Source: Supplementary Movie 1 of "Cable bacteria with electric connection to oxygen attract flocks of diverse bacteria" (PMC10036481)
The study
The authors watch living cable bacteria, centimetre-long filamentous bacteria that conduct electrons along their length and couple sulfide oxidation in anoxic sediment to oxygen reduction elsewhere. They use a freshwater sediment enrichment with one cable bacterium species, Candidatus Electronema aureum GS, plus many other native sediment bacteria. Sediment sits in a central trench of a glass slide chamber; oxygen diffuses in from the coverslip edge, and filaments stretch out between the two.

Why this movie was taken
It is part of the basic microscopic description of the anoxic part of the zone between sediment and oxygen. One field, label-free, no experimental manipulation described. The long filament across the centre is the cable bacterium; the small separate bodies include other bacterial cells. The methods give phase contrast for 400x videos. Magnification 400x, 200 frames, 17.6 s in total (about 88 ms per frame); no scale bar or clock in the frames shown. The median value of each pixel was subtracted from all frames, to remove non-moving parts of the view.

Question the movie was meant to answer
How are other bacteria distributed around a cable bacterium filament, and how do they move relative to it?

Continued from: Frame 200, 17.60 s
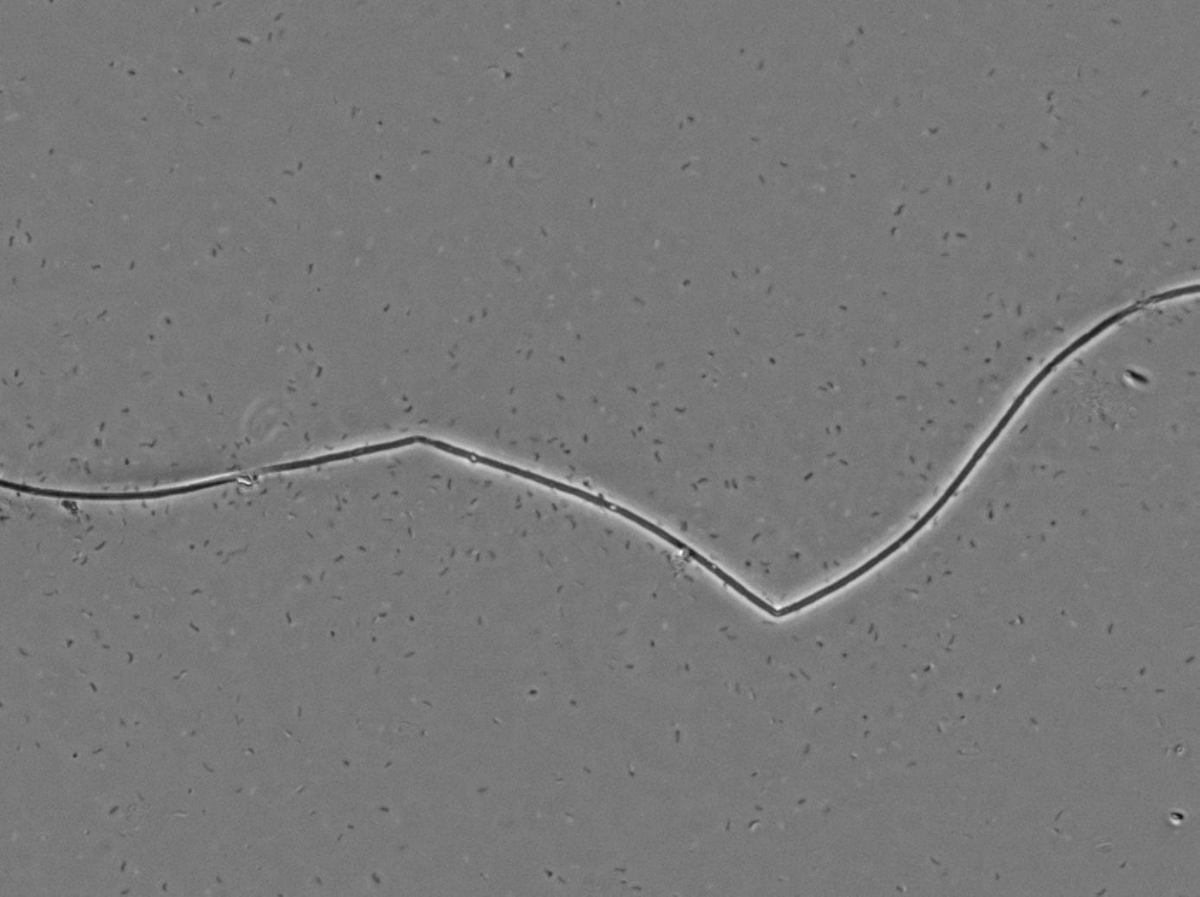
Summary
Cable bacteria are known from other work to conduct electrons along their chain of cells to distant, oxygen-reducing cells, giving this anoxic stretch an electrical link to oxygen. Here a loose crowd of small, free bacteria surrounds the filament from the first frame, about equally dense close to it along its whole length and somewhat wider beside the flatter stretch. Cells exchange within fractions of a second, yet the crowd persists to the end and moves with the filament.

The filament moves more slowly. From 0 to about 6 s it straightens, probably under pull: its sharper bend catches on a particle, slips free after about 4 s and opens. From about 7 s the pull fades; the chain is straightest around 8 to 9 s, with only shallow waves. From about 10 s more length enters beyond the steep stretch than leaves at the flatter end, and the chain folds into a zigzag that deepens until 17.5 s. Gliding outside the view may drive this; elastic recoil and rotation may contribute. The two bends keep nearly constant spacing whenever both are visible.

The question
The movie answers much of this. Distribution is clear for this one field: bacteria crowd on both sides of the filament, mostly separated from it by water, and thin to background within roughly twenty small-cell lengths. Motion is clear in kind: most cells beside the filament reshuffle independently, and the last 88 ms shows many already unmatchable. The halo follows the filament. Water it left in the first 5 s lost nearly nine tenths of its cells, and water it left after 10 s lost more than half, while water it approached in that later period nearly doubled its crowd. The crowd lags the filament by about half a second, perhaps a second late on. A few larger rods pass, turn or apparently touch the filament briefly (about 6.3 s and 14 to 17.5 s), and firm attachment was never convincingly shown. Swimming speeds, residence times and the attractant remain open.

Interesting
1. The two bends recur, flatten under load and travel with the chain. They could be weakened or pre-bent cell junctions. I am fairly confident they are fixed sites, but unsure of their structure. Electron microscopy of the same filament, and conductance across a bend, would test this.

2. The filament switches from tightening to buckling within seconds. Cable bacteria glide and can change direction at once (PMC7071850), and long gliding cyanobacteria buckle when their ends lose coordination (PMC12286601), so uncoordinated distant segments are a plausible cause. The early straightening looks fast for gliding, however, so stored bending may have been released. Wide-field tracking of natural marks along the filament would separate sliding, recoil and rotation.

3. Small bacteria follow a moving filament through anoxic water without attaching, while an apparently single curved rod returns repeatedly. That the crowd recentres so quickly favours active swimming over passive gathering. In the same study's laser-cut movie, the band of moving cells disperses within seconds from the fragment cut off from oxygen but persists along the connected one; other work also links flocking to filaments that conduct (PMC9998039). Some cells might therefore use the filament as an electron outlet through a soluble carrier, but this movie does not test that. Measuring or adding candidate carriers beside connected and cut filaments would.

